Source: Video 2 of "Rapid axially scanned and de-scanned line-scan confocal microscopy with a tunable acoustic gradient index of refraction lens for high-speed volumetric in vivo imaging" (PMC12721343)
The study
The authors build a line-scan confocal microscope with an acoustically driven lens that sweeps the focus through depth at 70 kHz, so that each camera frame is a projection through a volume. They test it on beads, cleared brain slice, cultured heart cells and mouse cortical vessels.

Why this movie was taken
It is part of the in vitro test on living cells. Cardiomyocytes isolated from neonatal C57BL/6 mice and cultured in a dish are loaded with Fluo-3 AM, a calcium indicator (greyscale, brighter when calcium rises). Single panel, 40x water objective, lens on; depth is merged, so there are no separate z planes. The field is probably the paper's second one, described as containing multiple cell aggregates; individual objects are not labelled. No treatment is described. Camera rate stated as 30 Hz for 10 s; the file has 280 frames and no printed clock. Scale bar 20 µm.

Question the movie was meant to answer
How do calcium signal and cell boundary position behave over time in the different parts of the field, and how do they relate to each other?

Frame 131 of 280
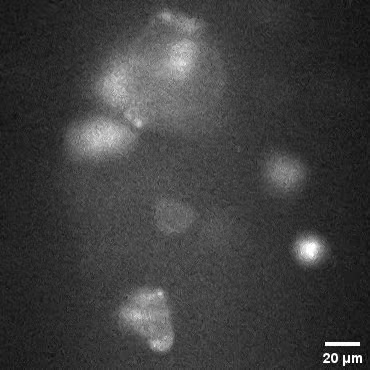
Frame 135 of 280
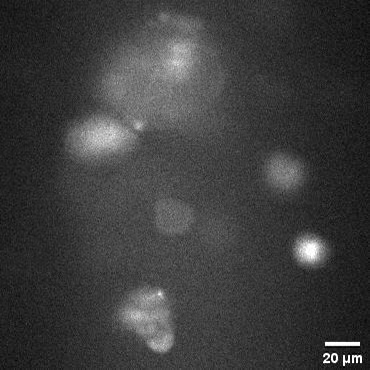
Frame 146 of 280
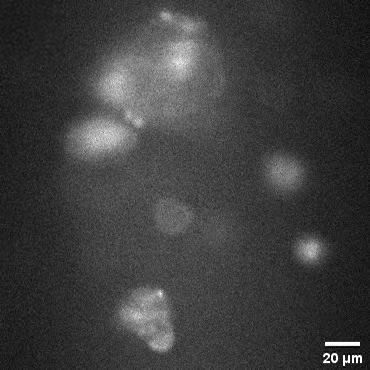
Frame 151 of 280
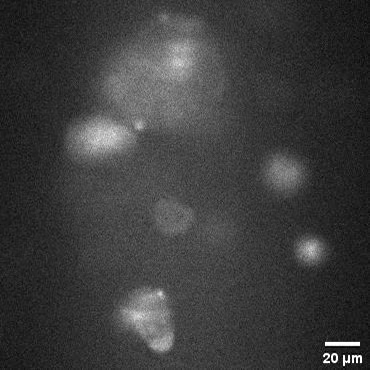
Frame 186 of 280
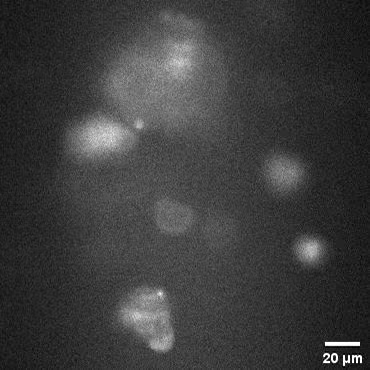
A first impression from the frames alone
One 5 µm spot releases calcium about every 0.9 s without starting an aggregate beat. Seen (earlier notes): Fluo-3 rises by about 14–18% at the same small spot at frames 149–150, 176–177 and 203–205, spaced about 27 frames apart, and again at 278–279. The last gap, about 75 frames, is close to but not exactly three cycles, so cycles may have been skipped or slowed. Nothing spreads and no boundary moves, although the same aggregate fired and contracted as a whole at 56–62. Known: store release sites can refill and refire, and coupled neighbours can drain current from a weak focus. Inference: this may be a local store clock held below threshold by its neighbours, or one cell that is poorly coupled. The regularity rests on only two equal intervals.

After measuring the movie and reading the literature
Brief local calcium flashes between heart-cell cluster beats
In one small clump of mouse heart cells that beat once in the recording, a 5-micrometre spot at its tip flashed clearly with calcium five times, and other spots flashed too, without the rest of the clump responding, but the timing was irregular and not the 0.9-second clock first reported.

The lower aggregate beats once, at frames 56-62. Between beats its lowest lobe is not silent. A patch at its lower right rim brightens by 19-32% at frames 88, 149, 176, 204 and 278. Five of five flashes lie within about 3 px of each other, measure about 5 by 4.4 um, rise in one or two frames and fade in two to four. The rest of the aggregate changes by at most 0.5% in all five, against 39% at the beat. At 8 SD, 24 aggregate positions give seven positive and no negative peaks; 383 background and eight silent-cell positions give none. At 3.5 SD background gives 100 positive and 84 negative peaks, so weak peaks, including several at this spot, are not relied on.

Two parts of the first account fail. The rhythm test went against it: intervals are 61, 27, 28 and 74 frames, phase locking is no better than random (p=0.71), and two near-equal gaps appear in 16% of random sets. The spot is also not unique: a site near (140,297) flashes five times, and one near (141,332) five times. "No boundary moves" cannot be decided at the lobe, because brightening at the rim shifts the edge estimate.

What is seen is confined, irregular calcium flashes at a few sites of one aggregate. Cause is untested. Confined store release, as a spark group or abortive mini-wave, is the likeliest reading. Against it, the flashes are larger and longer than single sparks, decay like the beat at that spot, and lie 5 px from a similar-sized patch that lingers after the beat. A small, poorly coupled cell therefore remains a serious rival. Holding by electrical loading cannot be tested here, and the other cell movie is too compressed to serve as a repeat.

The source paper already plots this signal. Its purple point in Fig. 4f lies on the lobe, and small peaks in Fig. 4g convert to frames 94, 134, 150, 176, 205 and 278, matching the movie. The passages read do not discuss them and stress synchrony within an aggregate. The nearest published result, opened, is recurrent irregular sparks at fixed sites in hiPSC cardiomyocytes. What is left as new is the setting only.

A weak lead: another site brightened at frames 55-56, just before the beat. It is one beat, about eight similar flashes there led to none, and chance alone gives 8%.

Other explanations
(a) Whole transients of one small, poorly coupled cell. For: the similar-sized slow patch in the beat tail near the site, and the beat-like decay. Against: patch and flash centres differ by about 5 px (2.8 um) and their maps correlate only 0.38; the site fires in step with neighbours in the one beat (57% of peak at frame 57, neighbours 57-64%). Not excluded; about 0.3. 
(b) Regular local clock held below threshold by neighbours. For: one pair of gaps, 27 and 28. Against: p=0.71 and 0.45, intervals 61 and 74. Regular clock about 0.03; electrical loading as the reason for failure is untested.
(c) Motion, focus, noise or compression. Against: 7 positive and 0 negative aggregate peaks at 8 SD against 0 in 391 control ROIs, and matching peaks in the authors' trace (same recording, so not independent). About 0.02. A local twitch adding to the brightness cannot be excluded.
(d) Driven by other aggregates: lags 6, 3, 11, 15, 26 frames after the last upper-aggregate beat and -5, 16, 1, -10, 14 from the round cell, no fixed lag seen; no formal test. About 0.03.
(e) Sites driving each other: 2 of 5 flashes coincide within 4 frames, circular-shift p=0.25. About 0.02.

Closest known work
Nearest: PMC3567046 (opened), hiPSC cardiomyocytes: spontaneous sparks are stochastic, tend to recur at the same site, and are not associated with whole-cell transients or propagation. Same: immature cardiac cells, fixed sites, irregular, confined. Differs: single human cells, 2.31 um and 30.9 ms against about 5 um and 2-4 frames here. Left as new: only that it is seen in a depth-merged neonatal mouse aggregate that beat once.
PMC6062622 (opened), rat trabeculae: lower-amplitude calcium waves in some cells and not others between beats, later synchronising to trigger a contraction. Differs: adult, isoproterenol plus caffeine, waves.
PMC7884338 (opened): sparks in resting cultured neonatal rat myocytes, line scan; same-site recurrence not described in the passages read.
PMC5818479 (opened): sparks in rat pulmonary-vein and left-atrial myocytes.
Abstract only: PMC13351706, a model of source-sink mismatch; PMC3695077, local releases in sinoatrial cells vary in timing beat to beat.

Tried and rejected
Periodicity: p=0.71 (5 events), p=0.45 (10 events); autocorrelation lag 27 rests on one pair of gaps. Second site periodicity: CV 0.20, p=0.12, not significant. Site synchrony p=0.25. Fixed lag to other objects: none seen. Duplicate or spliced frames: none (minimum frame difference 6.9, median 7.6). More flashes after the beat: strong blobs 0 before against 3.5 expected, Poisson p=0.03, but post hoc, and contradicted by a 5.6 SD peak at 33 and a 5.4 SD peak at 23 (second site), so dropped. Local twitch at the lobe: confounded by brightness. Peaks under 5 SD: dropped after tiled controls showed noise at 3.5 SD. Repeat in Movie 1: compression-limited.

